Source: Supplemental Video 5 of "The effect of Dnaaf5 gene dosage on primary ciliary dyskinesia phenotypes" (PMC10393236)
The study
DNAAF5 is a cytoplasmic factor involved in assembling the dynein motors of motile cilia. The authors edited mice to carry a missense variant found in patients (C498F in mouse, "MIS") or a null allele, and examined cilia in several tissues under different allele combinations.

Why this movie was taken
It is part of a transport assay on the ependyma, the ciliated lining of the brain ventricles. The lateral wall of a lateral ventricle was dissected from a MIS/MIS mouse (two missense copies) and kept as an ex vivo whole mount. Fluorescent beads (Fluoresbrite, 2 µm diameter) in buffered saline were deposited with a micropipette on the dorsal side, toward the anterior region of the wall. The bright spots are beads; no label on the cilia or tissue is described. A companion movie shows wild type. Single greyscale panel, 50 frames; frame interval, scale and tissue orientation in the image are not given.

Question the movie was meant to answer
Do beads move over the ventricle surface of this genotype, and if so in which directions, how fast and how far?

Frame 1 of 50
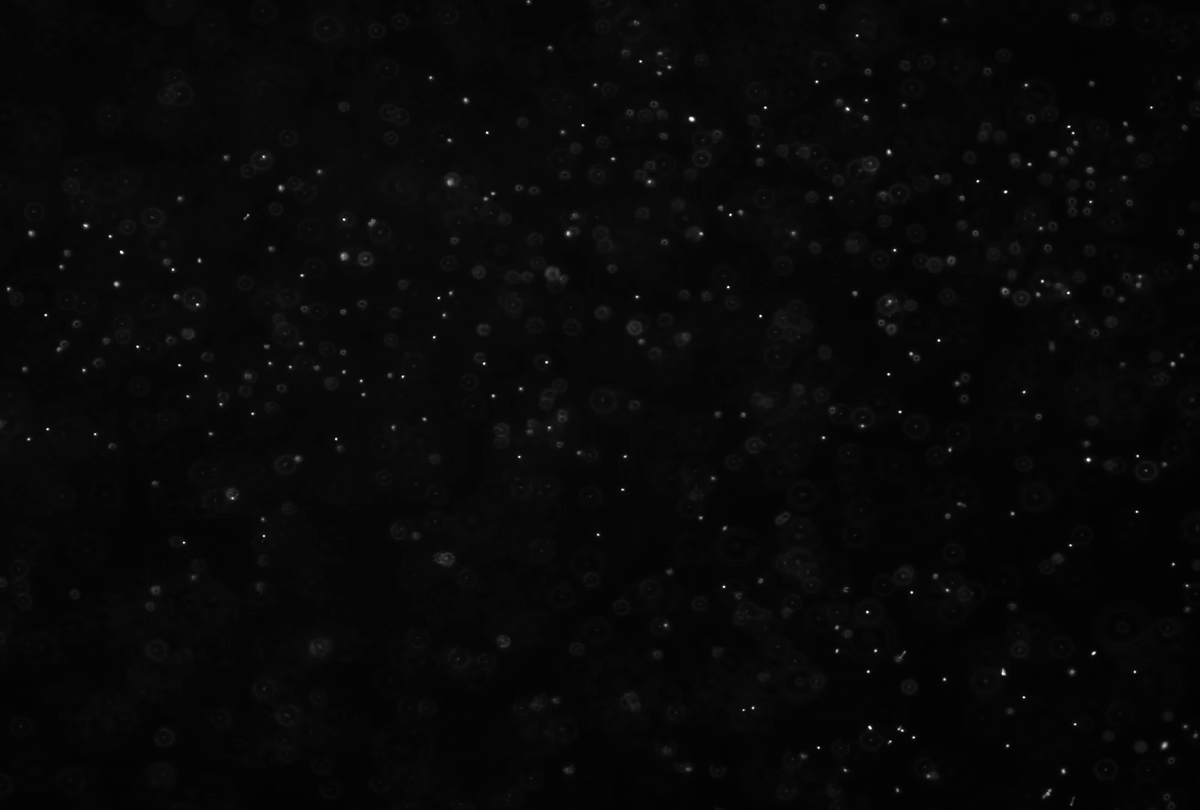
The ependyma is a single sheet of cells lining the brain ventricle, and each multiciliated cell carries a tuft of motile cilia. In healthy tissue, axonemal dynein motors slide the ciliary microtubules to drive the beat. Neighbouring tufts are aligned by planar polarity, so their strokes add up to a directed flow of cerebrospinal fluid close to the wall. DNAAF5 works earlier, in the cytoplasm, helping to preassemble those dyneins before they enter the cilium. Two missense copies could therefore leave cilia short of motors and beating weakly, out of step or not at all. The cilia are unlabelled here, so the beads must report for them: sustained, shared drift would mean the tissue still pumps, while jitter or stillness would mean little net propulsion.

At this moment the beads are already spread widely over the wall. Sharp points lie in the focal plane, while the many faint rings are defocused beads above or below it, so the fluid is loaded through some depth and only part of the population may feel the cilia. Most in-focus beads look round, but a few in one outlying area are short streaks, possibly fast-moving beads or touching pairs. One frame cannot establish flow, or whether the cilia beat.

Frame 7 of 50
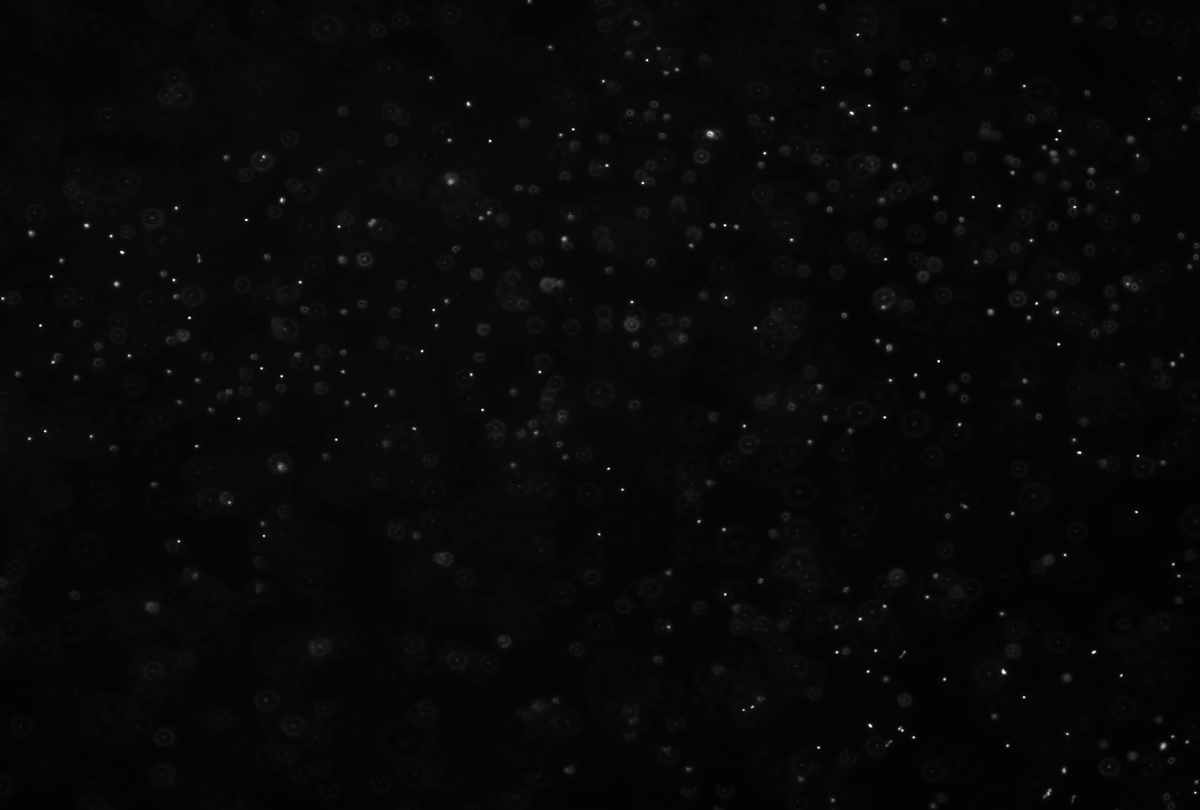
Fluid over this MIS/MIS wall is moving, slowly and not uniformly. Many sharply focused beads advance in small, steady steps, ending a few bead widths along a broadly shared oblique course. That coherence argues against Brownian jitter, and beads that hold position among them, about a third of those in focus, rule out drift of the whole preparation. One bright bead or clump crosses this stream at an angle, so the flow differs with place or depth. Most large defocused rings barely shift, suggesting that motion varies with depth.

The streaks in the outlying area report something else. They keep their sites, but several alternate between a line and a short dot from one frame to the next, always along the same line. An immobile clump would not do this. These are probably attached beads swept back and forth within the exposure, most simply by cilia that still beat. Single beads close by stay perfectly still, so vibration of the preparation is not the cause.

Local beating does not prove that cilia drive the bulk drift: currents left by the micropipette or convection in the bath could also do so. Without a frame interval, "slow" means only small steps per frame.

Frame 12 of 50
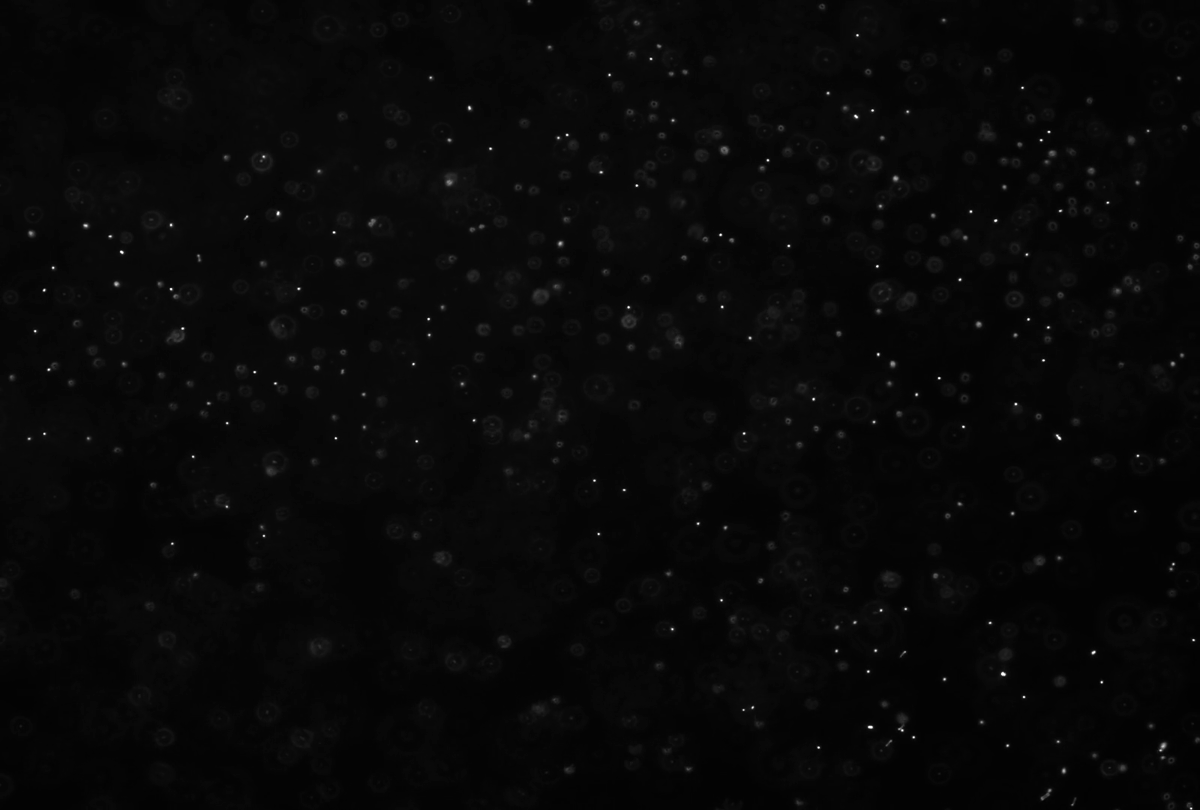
Fluid over this MIS/MIS wall keeps creeping along the same broad oblique course, but local paths now diverge clearly from it. Many sharp beads in the main stream advance a few bead widths in even steps, with no obvious slowing. A decaying micropipette current would eventually lose speed, though five frames are too few to exclude it.

Off to one side, two beads travel roughly across the stream, speed up over the interval and close in until they read as one short streak. Fluid there is probably converging or sheared, perhaps by active ciliary tufts or by a bath eddy. The bright clump noted earlier also keeps its own course and blurs into a ring, so it is changing depth by settling or vertical flow.

Many other beads keep their sites, consistent with attachment to the wall, but not all are at rest. The anchored streaks still swing along fixed lines, lengthening and shortening between frames, whereas several compact beads near them do not move at all. Surviving ciliary beating under the anchored beads is the likeliest cause. Whether such beating also drives the slow, poorly unified transport remains open.

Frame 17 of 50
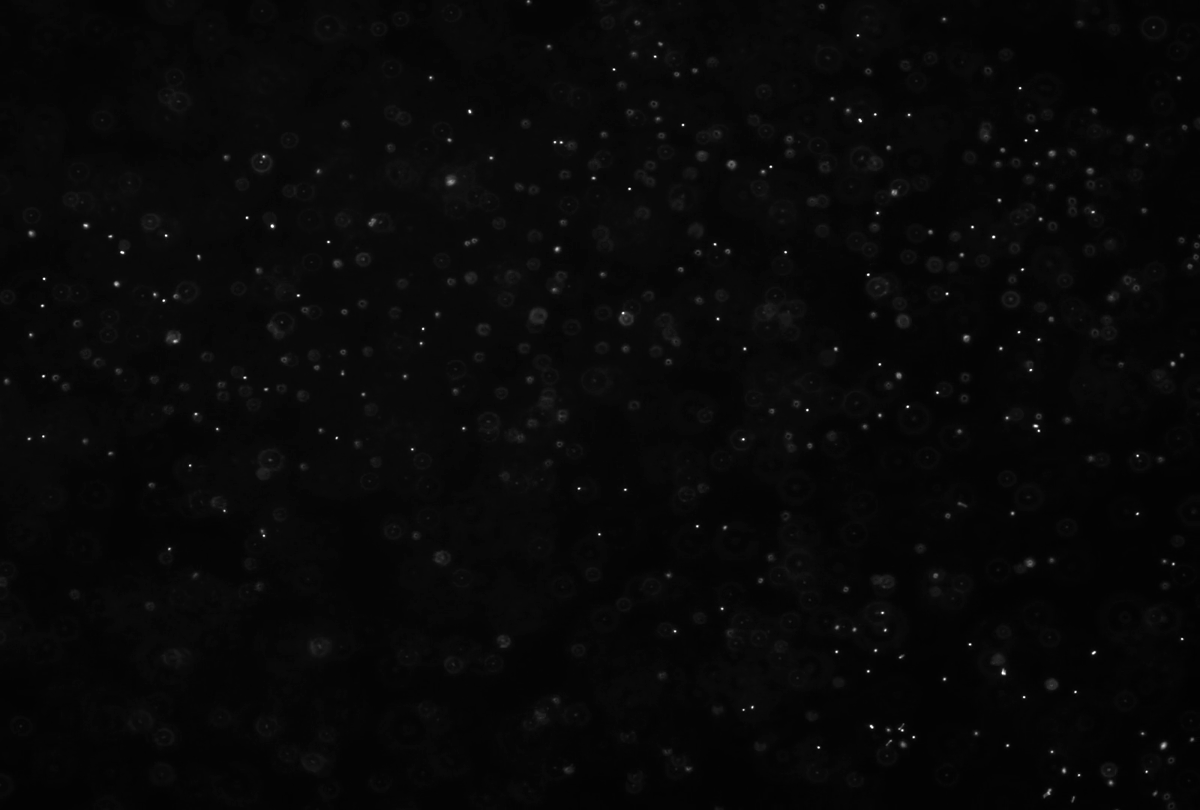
Fluid over this MIS/MIS wall is following a curved path rather than one straight stream. Sharp beads along one edge of the field move weakly against the main course, at about half its pace, neighbours farther along turn, and the rest continue obliquely with it, a few bead widths in near-even steps. This resembles an arch feeding the main stream; no bead closes a loop. Patchy or misaligned ciliary strokes could bend the flow this way, but so could recirculation in the bath, and unlabelled cilia cannot settle which. The lack of obvious slowing makes a dying pipette current somewhat less likely.

The two beads that had closed in now travel together at a steady pace, so their earlier acceleration was not sustained. They swing around each other and stay just resolvable, consistent with local shear. Near the cluster of anchored beads, the fastest free beads go roughly three times as far as the main stream. Attachment, not still fluid, therefore probably holds their neighbours, and the fluid is quickest where anchored beads are also being rocked. Most large defocused rings still barely shift.

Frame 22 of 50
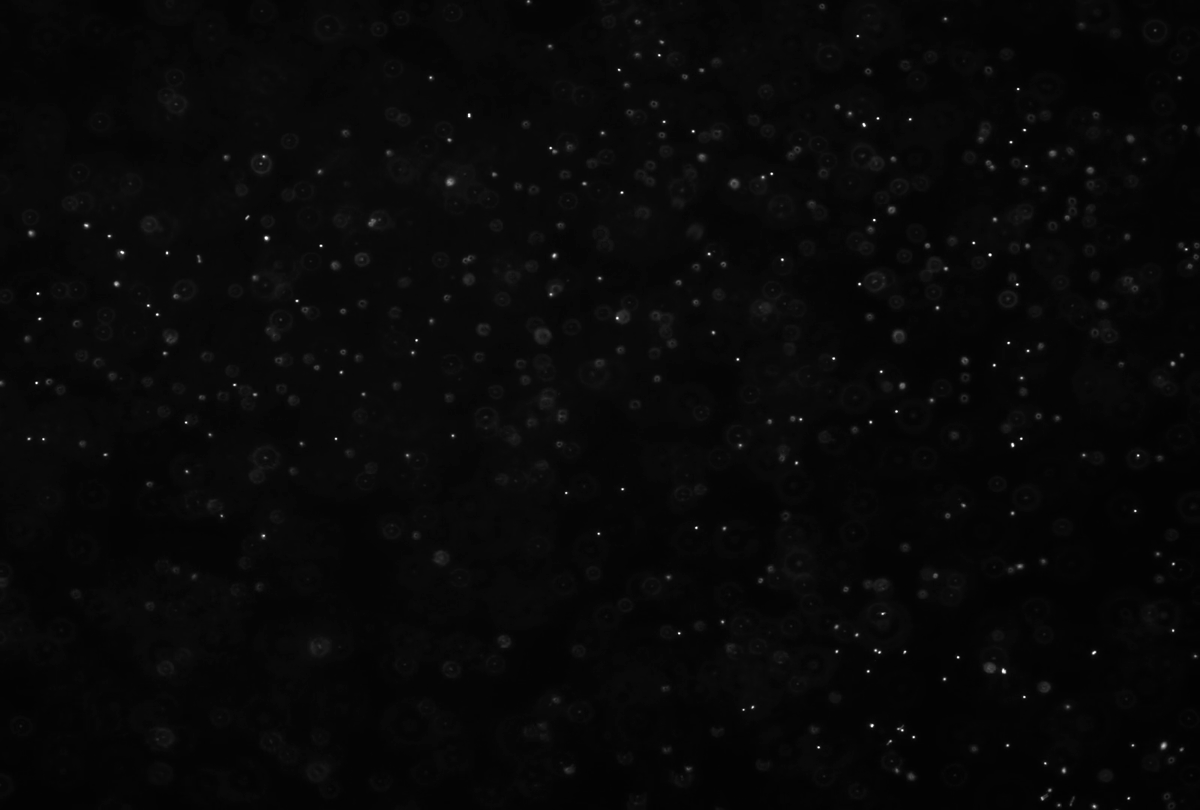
Fluid over this MIS/MIS wall keeps flowing slowly along its curved course. Sharp beads in the main stream again advance a few bead widths obliquely, while those along the far edge still creep partly against it. With a similar pattern continuing and no clear general slowing, a fading pipette current becomes a weaker explanation, but steady convection remains possible.

One tight bead pair goes nearly three times as far as most of the stream. Its path bends during the interval, and its two beads rotate about each other and separate slightly, as expected where neighbouring layers of fluid move at different speeds.

Several moderately defocused beads also travel steadily, crossing the main stream at a steeper angle. One approaches two similarly blurred beads that do not move. Blur alone therefore does not identify still fluid: those two may be attached to tissue at another depth. The anchored streaks in the outlying cluster go on swinging along fixed lines, so local ciliary beating probably persists there; its share in the wider flow remains a guess.

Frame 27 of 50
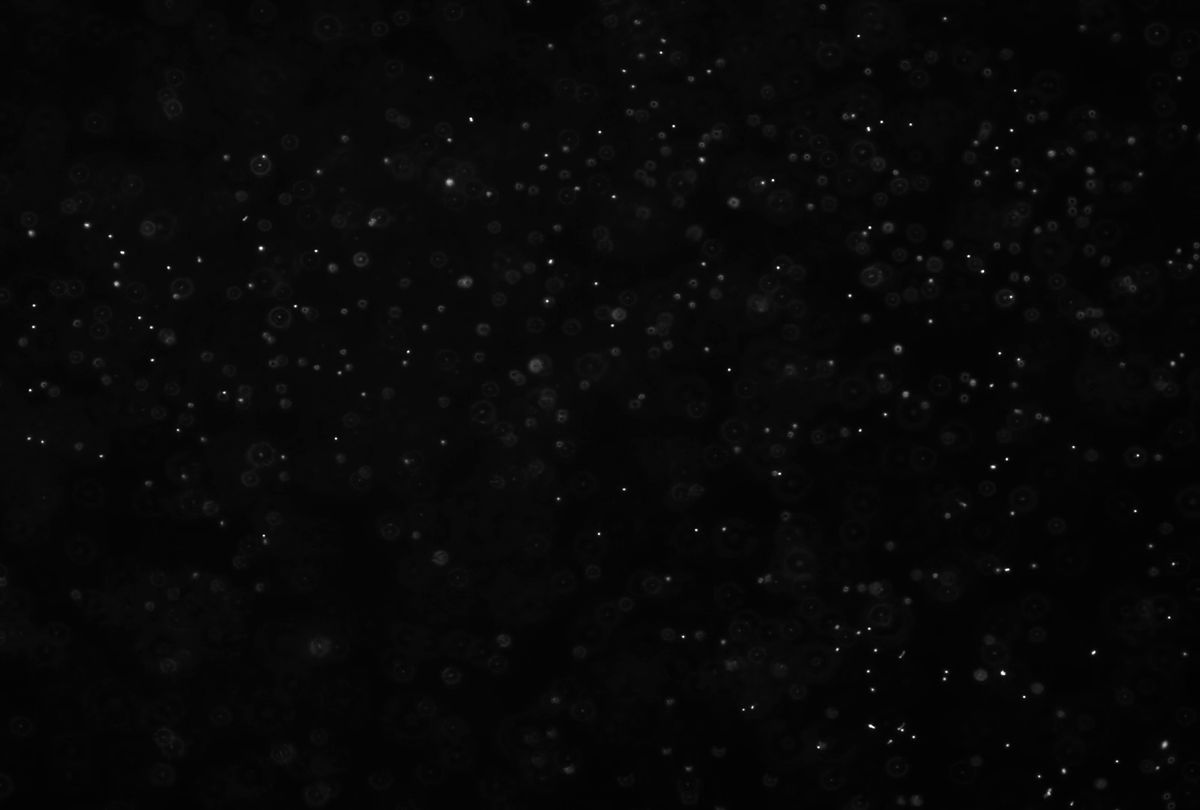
Fluid over this MIS/MIS wall keeps moving with no clear overall slowing. The main stream still advances obliquely a few bead widths, and sharp beads along the far edge still creep partly against it. The tight pair bends from crossing the stream toward following it, while its two beads draw further apart. Not far from the pair, another sharp bead moves with a component opposed to the pair's, so flows from different sides meet here.

One strongly defocused bead covers roughly twice the stream's typical distance, closing on blurred beads that still hold position. Another sharpens as it travels, so it is also changing depth, by sinking, rising or following a sloping flow.

Many beads scattered among the moving ones keep their sites, probably attached, and the streaks in the outlying cluster keep oscillating there. Beside them a bright compact bead or clump, held at one spot so far, shifts slightly from frame to frame and at the end of the interval lengthens, as if its hold were loosening. Local ciliary beating is the likeliest source of the rocking, but steady convection could still carry the bulk stream, so the flow as a whole cannot be credited to residual dynein function.

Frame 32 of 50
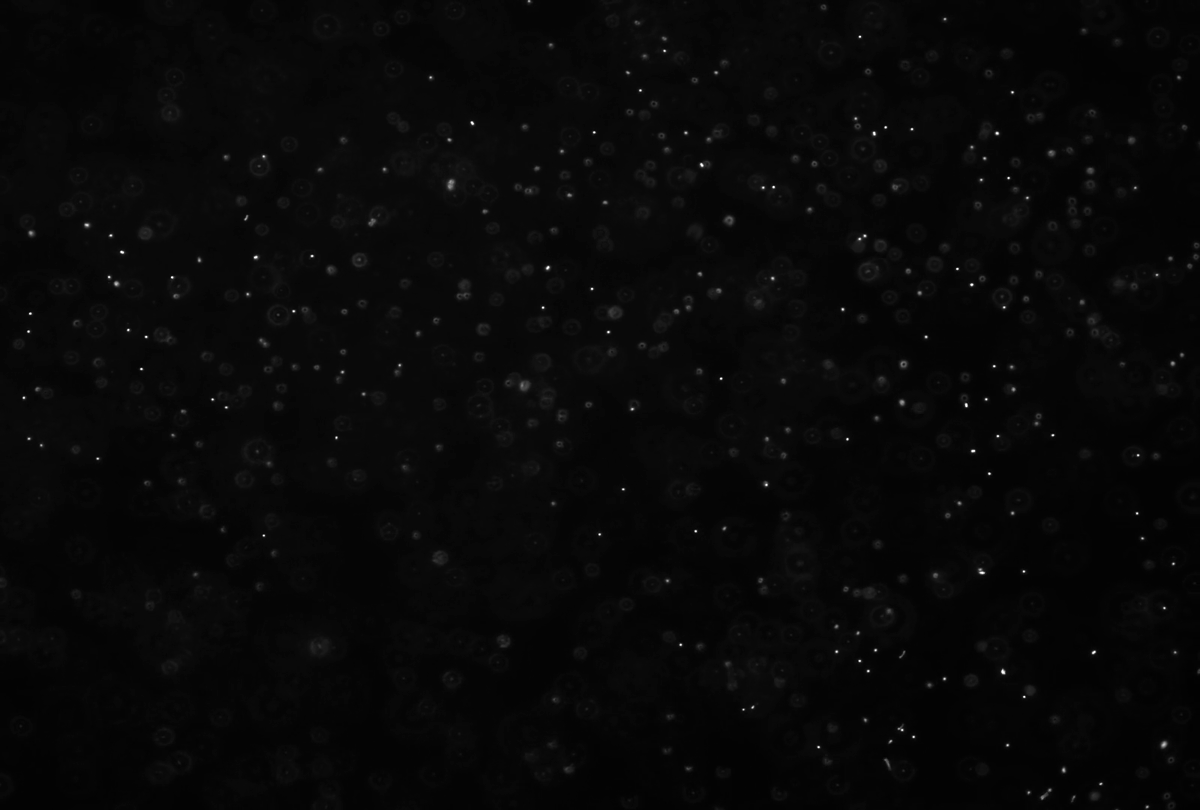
Attachment to this MIS/MIS wall gives way at one site. The bright bead or clump held in the outlying cluster since the start shifts, comes free and is carried off as a tumbling, sometimes streaked body, soon moving several times as far per frame as the main stream and leaving nothing behind. Beside it, anchored streaks continue to swing on the spot. Beads here can evidently be held, shaken and released, and the fluid next to them is fast. Beating cilia probably do the shaking; whether they or the stream broke the bond is not visible.

Elsewhere the fluid carries neighbouring beads apart. Two sharp beads that start close together separate steadily: one continues obliquely with the main stream, while the other turns until it moves partly against it. This indicates local shear.

The defocused bead noted earlier draws alongside the blurred beads that hold position, without stopping, and sharpens as it goes. Fluid around them is therefore probably mobile, with the stationary beads attached or at another depth. The pace of the main stream remains similar. Weak or misaligned ciliary beating could contribute, but bath convection could still account for the broad pattern.

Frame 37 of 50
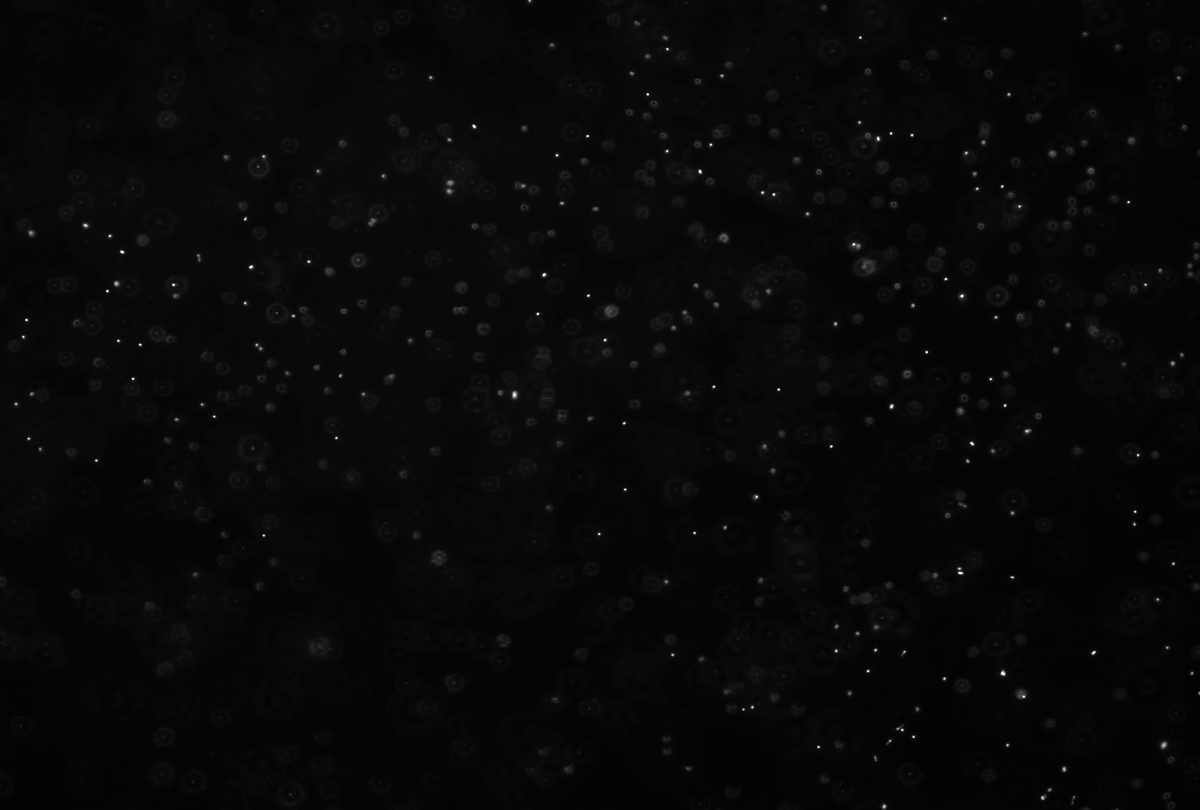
The anchored beads continue to report local motion at the MIS/MIS wall. In the outlying cluster, short streaks stay at one site while their shape changes between frames: one lengthens and shrinks, another swings from one end of its line to the other. Several go through this repeatedly and regularly, each at its own apparent rhythm, while compact beads next to them remain still. Neither random jostling nor a steady current would do that. Cilia that still beat, each sweeping an attached bead, are the likeliest cause. The rhythm is sampled too coarsely to give a beat frequency, and the cilia themselves are not seen.

In another part of the wall, one bright attached spot resolves into two, and the downstream one begins to edge away while the other stays. It looks like a second release, although a bead arriving from another depth could mimic it.

The bulk fluid keeps its slow, sheared flow. Most free beads still creep obliquely, while one travels across and partly back toward a neighbour. A blurred bead slides over a larger stationary ring without slowing, supporting mobile fluid at a different depth from attached beads. Local ciliary motion would not prove that cilia drive this flow.

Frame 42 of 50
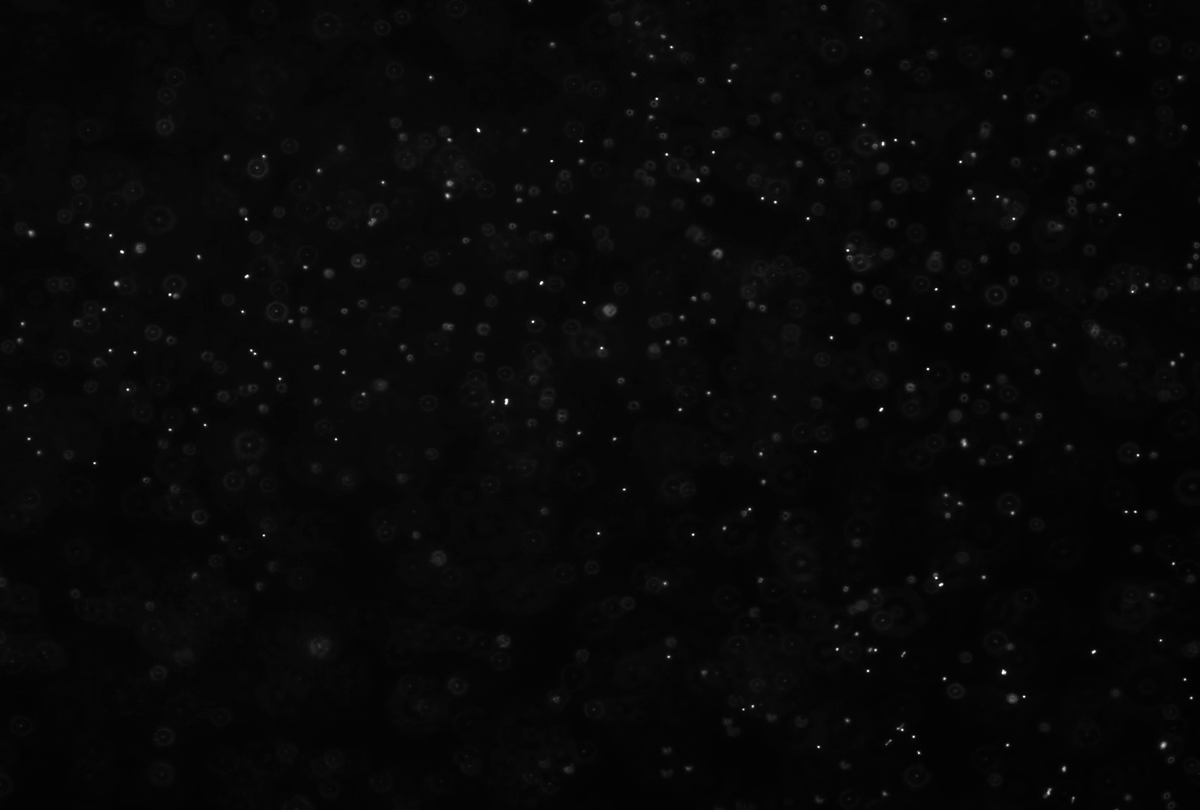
The fluid over this MIS/MIS wall keeps the same slow flow, and its pace still shows no general decline. Most sharp beads creep a few bead widths obliquely, while those at the far edge keep drifting in a divergent direction. A tight pair and a nearby single bead cross the stream at about twice its usual distance, and the pair turns as it goes. Another close pair separates, again indicating shear between neighbouring fluid.

The blurred bead that overlapped a large stationary ring has now cleared it. The bead that parted from a bright attached spot is moving farther downstream while its partner stays, so attachment there was probably broken. Local stillness therefore mostly marks attachment or a different depth.

In the outlying cluster, short streaks keep swinging on the spot, and smaller rocking of attached beads is visible elsewhere on the wall too. Debris stirred by the stream should sway with its neighbours, but these beads move at different rhythms beside motionless ones. Surviving cilia therefore remain the better explanation. Whether their beating sets the direction of the stream cannot be read from the beads.

